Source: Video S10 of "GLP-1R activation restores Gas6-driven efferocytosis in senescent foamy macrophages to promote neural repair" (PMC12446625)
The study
The authors work on spinal cord injury in mice. They ask how taking up myelin debris affects macrophages and their clearance of apoptotic cells (efferocytosis), and test Exendin-4 (Ex-4), a GLP-1 receptor agonist, and Gas6, a ligand of the receptor Axl.

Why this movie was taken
It belongs to a set comparing treatments of mouse bone marrow-derived macrophages given unlabelled apoptotic cortical neurons (killed with staurosporine). This one is probably macrophages given myelin debris and Ex-4, with Gas6 silenced by lentiviral shRNA. The file has no descriptive caption, so the condition is inferred from file order; the neighbouring movie adds recombinant Gas6. Single grey panel, label-free optical diffraction tomography of live cells, no fluorescent markers. The paper reads bright cytoplasmic puncta in debris-treated macrophages as lipid droplets. No label says which cell is the macrophage or the neuron. Printed clock 00:00:00 to 01:20:00 (80 min). Scale bar 5 µm.

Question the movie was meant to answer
How do the macrophage and the apoptotic neuron interact under this treatment, and is the neuron taken up within the filmed time?

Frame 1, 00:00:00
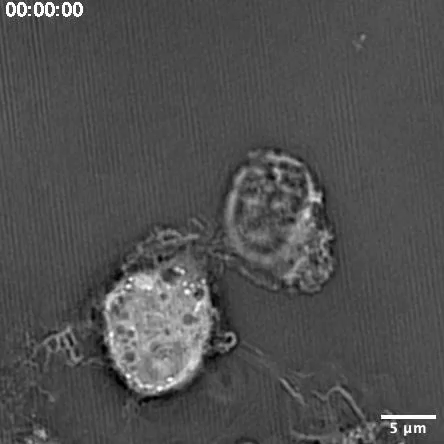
This is a test of efferocytosis, in which a macrophage recognises and engulfs a dying cell. Apoptotic cells expose phosphatidylserine. Gas6 can bridge that lipid to Axl on the macrophage, and receptor signalling then drives actin-based protrusions into a phagocytic cup that closes into a phagosome. If the inferred condition is right, this macrophage has eaten myelin debris, received Ex-4 and lost much of its own Gas6, so the movie asks whether it can still take up a neuron without that bridge. Other bridges and receptors could partly compensate.

The lower cell is probably the macrophage. Its cytoplasm has a high refractive index, holds many low-index vacuoles and carries bright puncta near its edge, which fit the lipid droplets the paper describes after debris uptake. It is compact, about 10 by 12 µm, but extends a ruffled, thin lamella toward its neighbour. That neighbour, probably the apoptotic neuron, is similar in size but much less dense, with a coarse granular interior inside a smooth rim and a frothy, irregular margin on its far side, consistent with a degenerating cell. The identities rest on the ruffles, vacuoles and puncta rather than on density: in companion movies the macrophages are mostly widely spread, and small dense bodies lie beside or inside them. If this low-density cell is a neuron, it has probably already lost much of its content, as in late, leaky death.

Fine processes span the narrow gap, so the cells are at or near contact. No cup surrounds the neuron, and a target this large would demand extensive membrane and actin remodelling.

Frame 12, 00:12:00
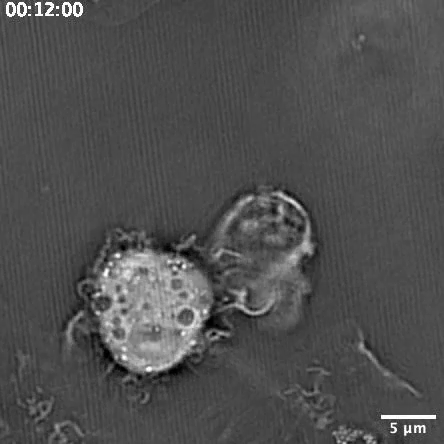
The macrophage first explores without a fixed direction, then engages the neuron. By 8 minutes its leading lamella has withdrawn and ruffles have arisen on its far side and its lower flank, leaving a clear gap. This weakens the idea that the opening processes were a lasting attachment, and suggests early protrusion was not locked onto the target. The neuron meanwhile drifts about 1.5 µm closer with no visible link to the macrophage.

Between 8 and 12 minutes contact is made: curved, sheet-like folds, probably actin-driven and from the macrophage, lie across the neuron's near side. The neuron shifts 2–2.5 µm, mostly sideways along the macrophage's front and less than 1 µm toward it, while the macrophage itself moves about 1.5 µm, mainly toward the neuron. Both cells therefore close the gap. Because the neuron was already drifting before contact, pulling is possible but not shown. Its smooth rim is lost near the folds and its frothy margin blurs, which could mean deformation, membrane overlap or tilting out of focus.

One vacuole near the contact is nearly 2 µm wide, a little larger than any there at 8 minutes, perhaps a macropinosome formed by ruffling or a fused vacuole. It is far too small to hold the neuron, which remains outside. This is engagement, possibly an early cup, but not uptake.

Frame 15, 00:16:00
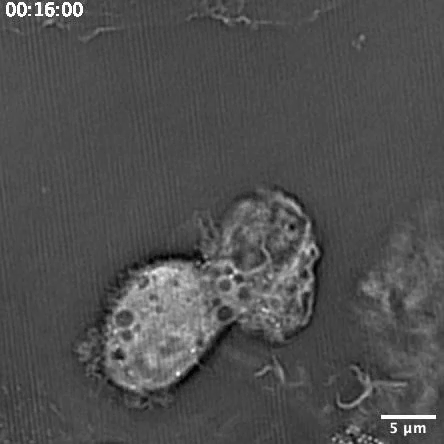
The macrophage has gone from probing to committing cytoplasm to the neuron. Its rounded body has lengthened along the axis between the cells and now opens through a neck about 5 µm wide, where a clear gap lay at 12 minutes. Several vacuoles sit in this neck, probably including the large one formerly near the contact, so cell contents are moving forward along with membrane. Actin-driven protrusion, with contractility at the rear, could do this.

Beyond the neck, vacuole- and granule-rich material runs along the neuron's lower flank to a ruffled far edge, and a curved fold borders the neuron's near face. This fits one side of a phagocytic cup, although the material could be the neuron's own frothy cytoplasm, or cell overlap. The neuron has barely moved, which gives no support to pulling. Fewer peripheral puncta are visible, more likely through redistribution or loss of focus than lipid consumption. The neuron's upper side still looks uncovered, so uptake is incomplete.

Beyond the neuron a broad, out-of-focus mass, more than 7 µm wide and about 16 µm long, has come into the field. It lies above or below the focal plane and may be another cell, raised membrane of a neighbour, or dying material.

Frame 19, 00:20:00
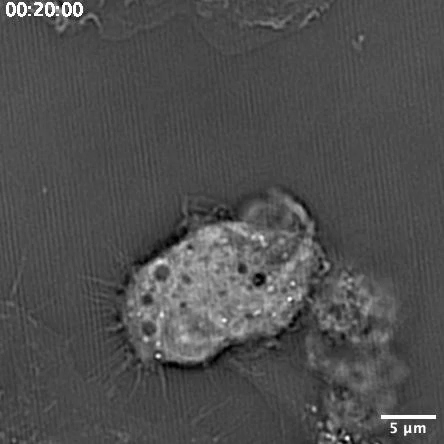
The macrophage now brings its main body onto the neuron, turning a narrow reach into a broad advance. The neck has filled into one continuous cell nearly 20 µm long, and the rear edge has come forward about 3 µm, leaving thin retraction fibres, the strands that stay stuck to the substrate when an edge pulls away. This fits actin-driven advance at the front with actomyosin contraction at the rear.

The neuron's far rim has hardly moved, so the macrophage is advancing onto its target rather than reeling it in. The vacuolated flank material now merges with the macrophage's cytoplasm, supporting the view that it belonged to the macrophage. A less dense zone continues from the exposed neuron into the macrophage's front, bordered by a dense arm, as a deepening cup would look, though crawling over or under the neuron could look similar. A cap of neuron still protrudes, so uptake is incomplete.

Bright puncta remain as sparse overall as at 16 minutes, but some now lie at the front, so droplets have probably travelled forward with the cytoplasm.

The mass that was out of focus at 16 minutes has reached the macrophage's front flank. Its near part is a rounded, lattice-textured body about 6 µm across, almost touching the macrophage and partly sharp. It could be a second dying cell or part of a neighbouring macrophage; no cup forms on it.

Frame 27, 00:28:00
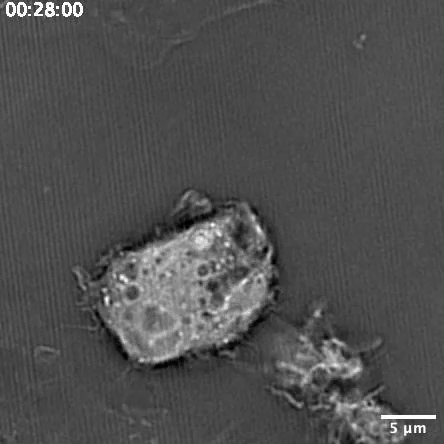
The macrophage now switches from advancing to drawing the neuron in. The joined cells shorten from just under 20 µm to about 18 by 24 minutes and 16–17 by 28. The neuron's far rim comes back about 4 µm, 1.5 of it before 24 minutes and the rest after. The macrophage's rear edge holds until 24 minutes, then moves 1–2 µm the other way, back over its retraction fibres and with new ruffles there, so the pair also shifts bodily rearward. Actomyosin contraction of a cup gripping the neuron would do this. The earlier picture of a macrophage simply advancing onto a stationary target therefore no longer holds.

The exposed cap blurs, then disappears into a shared outline, leaving a less dense zone behind a thin dense rim and a sharp inner seam. This fits a cup closing over the neuron, but a sealed phagosome is not resolved, and the zone looks smaller than the original neuron, so compression or overlap in depth remains possible. Vacuoles and bright puncta gather beside the zone, perhaps endosomes or lysosomes and lipid droplets.

The frothy body that lay against the flank until 24 minutes is not taken up. By 28 minutes its rounded, lattice-textured part is no longer recognisable and a ruffled mass lies farther from the macrophage; whether the body dispersed, left the focal plane or joined that mass cannot be seen.

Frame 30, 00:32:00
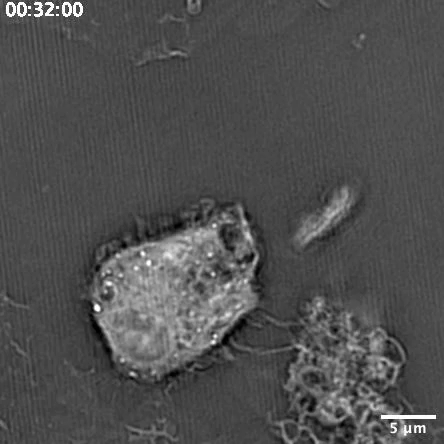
The joined cells now settle: shortening has almost stopped, and the compact body shifts back as a unit. Its length falls by less than 1 µm, to about 16 µm, because the thin rim over the presumed neuron retreats about 1 µm while the rear edge moves back nearly as far. Cortical tension could hold this shape, but little further drawing-in is seen. The sharp inner seam fades and several large vacuoles shrink or leave focus, so the neuron's boundary can no longer be traced.

Behind the rim, only a low-density pocket 2–3 µm wide remains distinct. Digestion of a whole neuron in four minutes is implausible; compression, displacement in depth, or a fluid-filled space is more likely. This fits internalisation but does not prove it. Bright puncta persist, now including the edge away from the pocket, which suggests redistribution of lipid droplets.

The frothy material outside spreads into a mesh of loops and vesicles, and two fibres about 4–5 µm long link it to the cell's flank. These are probably membrane tethers or retraction fibres, so the separation I described at 28 minutes was incomplete. A blurred, elongated body about 8 µm long has appeared a few micrometres beyond the macrophage's front. It is as long as a cell, so it may be a cell or large fragment lying edge-on or entering focus rather than small debris.

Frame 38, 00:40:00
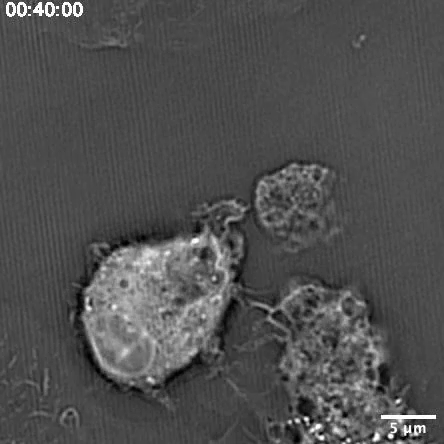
The macrophage stops drawing in and withdraws its front, then starts probing again, leaving uptake less certain. Its front draws back about 2.5 µm and its rear edge moves back about 1.5 µm, so the cell retreats more than it contracts. The low-density pocket shrinks by 40 minutes, leaving a darker, vacuolated zone behind a dense inner seam that is visible again, where compressed cargo or macropinosomes could sit. No sealed phagosome is resolved. The smooth oval at the opposite end sharpens. A similar smooth area lay at this pole before the neuron was touched, so it is probably the macrophage's nucleus, not cargo.

At 36 minutes a granular, low-density body about 8 µm across lies almost against the macrophage's front. It matches the elongated object of 32 minutes in length and lies near its place, so the two may be one body that has turned or settled into focus. Its density and texture resemble the original neuron and the frothy body seen at 20–24 minutes. It could be a second target, or the first neuron escaped or never enclosed: macrophages squeezing soft gel targets sometimes release them suddenly (PMC8585483), though no release is seen here. Between 36 and 40 minutes it moves about 2.4 µm away. Fresh ruffles reach nearly to it across the widened gap, but no cup forms.

The frothy material consolidates into a cell-like, vacuolated body, with bright puncta along its far part. It may be another debris-loaded macrophage rather than shed material, still tethered to the first by a branched strand.

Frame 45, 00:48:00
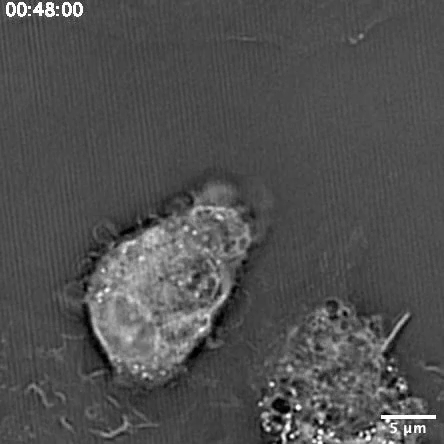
The macrophage captures the second granular body by gripping it and then extending over it, repeating its handling of the first neuron. By 44 minutes its ruffles have condensed into a narrow, knotted stalk on the body, which deforms, partly blurs and shifts 3–4 µm, partly toward the macrophage's front. The macrophage's rear stays put until then. Actin-based grasping with some pulling would explain this, though a blurred body may also be moving in depth. Between 44 and 48 minutes the main movement is the macrophage's own: it lengthens from about 14 to 17–18 µm, its front advances about 4 µm over the body's position and its rear follows by about 1 µm.

By 48 minutes the separate body is gone, and a vacuolated lobe about 5–6 µm wide is broadly joined to the macrophage's front. It could be the body within a cup, or macrophage cytoplasm overlying it; an out-of-focus cap beyond suggests that closure is incomplete.

Behind this lobe, the dark zone I could not resolve earlier now has a curved, partly doubled boundary enclosing vacuoles, about 4–5 µm across. That strengthens the case for internalised, compacted cargo from the first neuron, without proving a sealed phagosome.

By 44 minutes the branched tether has gone, leaving a single long strand at the macrophage's lower flank. By 48 minutes that is lost too and the debris-loaded neighbour has pulled back slightly, leaving the cells visibly separate.

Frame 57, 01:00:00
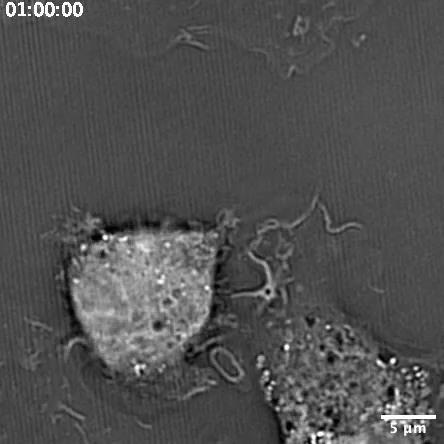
The macrophage absorbs its front lobe and rounds up, apparently ending the second capture. By 52 minutes the blurred cap has gone and the lobe blends into the body; between 52 and 60 minutes the cell shortens to about 14 µm and its front retreats, consistent with cortical actomyosin contraction. No granular body is left outside, so uptake is plausible, but the lobe may have been mostly macrophage cytoplasm.

The curved, doubled boundary dissolves by 56 minutes, leaving scattered vacuoles mostly about 1 µm or less. Phagosomes can fragment as they mature, but this is fast for a whole neuron; moving out of focus or dispersal of clustered vacuoles is as likely. My 48-minute case for compacted cargo is therefore weaker.

Ruffles still move around the macrophage's edge, flaring at its lower flank at 56 minutes. The debris-loaded neighbour spreads back toward it, and by 60 minutes branched strands nearly bridge the gap, perhaps its exploratory processes or membrane left by either cell.

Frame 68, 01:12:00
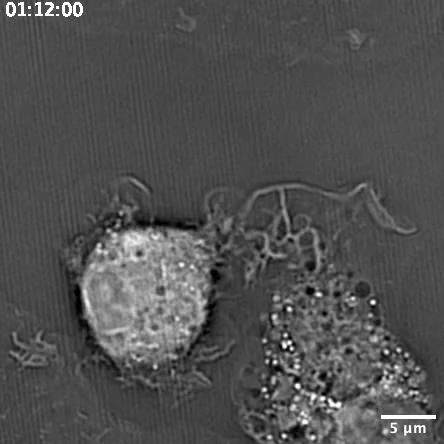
The macrophage stays rounded up while its edge keeps probing, and the debris-loaded neighbour advances to meet it. The macrophage's body narrows from about 13 to 12 µm. At 64 minutes a ruffled lobe carrying bright puncta and vacuoles flares from its edge on the side away from the neighbour, then flattens back, so lipid droplets can move with the cytoplasm within minutes.

The neighbour's leading edge moves forward about 4 µm. Its branched strands re-form as loops by 64 minutes and as a long, branched fold by 72 minutes. At 68 minutes the faint outline of a very thin lamella about 9 µm across lies ahead of its body, so much of its front is nearly invisible and the strands are probably folds on that sheet. Such turnover favours active, actin-driven ruffles over the leftover membrane I allowed for earlier. By 72 minutes these ruffles touch or overlap the macrophage's own; no cup forms, so this looks like exploratory contact rather than engulfment.

A smooth oval about 6 µm across sharpens in the macrophage. A similar oval has lain at the cell's rear since before the first capture, so it is very probably the nucleus rather than cargo. The other vacuoles remain small and no phagosome is resolved. No granular body reappears outside, which is compatible with uptake but does not prove it.

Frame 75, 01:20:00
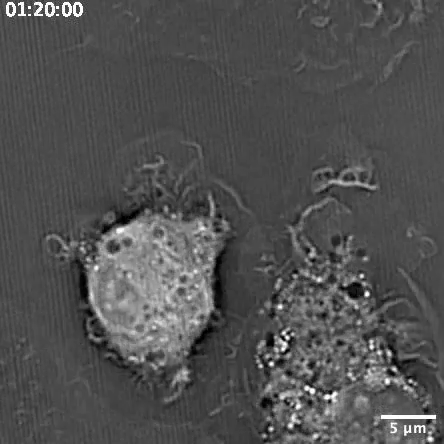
The two cells end their contact without engulfment, while the macrophage resumes probing. By 76 minutes the branched fold between them has broken up and the debris-loaded neighbour's ruffles have shortened or separated into loops, while the macrophage throws a long curved fold of its own into the gap. By 80 minutes this fold has thinned and the gap is mostly open. This supports exploratory contact at 72 minutes. Only the ruffles disengage: the neighbour's vacuole- and puncta-rich body keeps advancing about 3 µm alongside the macrophage rather than retreating. By 80 minutes it sends fine folds from its outer flank, which was smooth four minutes earlier, so these are more likely new ruffles than retraction fibres.

The macrophage lengthens slightly, from about 12.5 to 13.5 µm, with fresh ruffles at its front. Vacuoles about 1 µm across appear beneath them, perhaps macropinosomes. Its smooth oval, now with dense inner spots, resembles the neighbour's smooth, spotted region, strengthening the nucleus reading over cargo.

Ruffles farther off probably belong to a third cell, whose edge has come and gone at the border of the field since about 16 minutes. Neither granular body has clearly reappeared, but no sealed phagosome is resolved: capture is well supported, complete uptake only plausible. This movie alone cannot show how Gas6 silencing affected either.

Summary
Efferocytosis requires a macrophage to find a dying cell, grip it with actin-driven membrane, close a cup and process the phagosome. Here the presumed macrophage probes without fixed direction until about 8 minutes, then lays folds across the presumed neuron by 12. By 16–20 minutes its vacuole-rich cytoplasm advances onto the target, leaving retraction fibres behind. Between 20 and 28 minutes the joined cells shorten from just under 20 to about 16.5 µm and the neuron's exposed cap disappears, as expected if actomyosin contraction draws it in. By 32 minutes shortening has nearly stopped and only a small low-density pocket remains distinct.

A second granular body lies against the macrophage's front by 36 minutes and moves off slightly by 40. It is gripped by a stalk at 44 and covered at 48, as the macrophage lengthens to 17–18 µm. The macrophage then rounds up, retaining mostly small vacuoles at 60 minutes. A neighbour rich in bright puncta, probably another debris-loaded macrophage, touches ruffles with it at about 72 minutes; the ruffles part, while the neighbour's body continues alongside. By 80 minutes the macrophage is ruffling again.

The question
The movie answers this partly. The macrophage engages the neuron (12–20 minutes) and draws it into a shared outline (20–28 minutes), which supports active capture. Its in-focus outline grows from about 90 µm² before contact to 120–135 µm² at 28–56 minutes, and its average density falls, as added low-density cargo would cause; flattening could do the same, and the area falls to 115–120 µm² at 72–80 minutes. Uptake within 80 minutes is plausible, since neither granular body clearly reappears outside at the end, but complete internalisation is unproven: no sealed phagosome is resolved, the curved boundary at 48 minutes is lost by 56, and overlap in depth or compression could mimic uptake. Two companion movies show dense round inclusions, about 3–4 µm across, that stay distinct inside cells for 80 minutes and may be ingested material; nothing comparable persists here. The second body could also be the first neuron having escaped, or material from the frothy mass beside the macrophage at 20–24 minutes. Cell identities are inferred from behaviour. If the condition is as inferred, Gas6 silencing did not prevent capture by this cell, but residual or external Gas6 and other bridging molecules could contribute. One cell without matched controls cannot show the treatment's effect.

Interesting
1. The macrophage advances onto the first target, then shortens; with the second it grips, advances about 4 µm over it and then shortens again. Separate actin-protrusion and myosin-contraction phases may drive capture. Confidence is moderate for the sequence, low for the mechanism. In macrophages taking up antibody-coated gel particles, Arp2/3-driven actin constricts the target and myosin II helps close the cup (PMC8585483). Imaging labelled actin and myosin while acutely inhibiting Arp2/3 or myosin II would test this here.

2. The capturing macrophage holds fewer strongly bright puncta than its neighbour at 60 and 80 minutes, about half as many per unit area or less. Uneven debris loading or lipid turnover could create cells with different appetites. The contrast is clear for the brightest puncta only, and its link to appetite is speculative because the neighbour was not seen offered the same target. Labelled myelin, a lipid-droplet dye and pH-sensitive apoptotic neurons would allow cell-by-cell comparison.

3. The presumed cargo region gives way to small vacuoles within about 30 minutes of capture. This could be phagosome shrinkage or fragmentation, but focus change is equally likely, and the dense inclusions that last 80 minutes in companion movies argue against routine breakdown this fast, so confidence is low. Volumetric dry-mass measurements with a cargo dye and phagosome-membrane marker, with and without PIKfyve inhibition, would distinguish these.

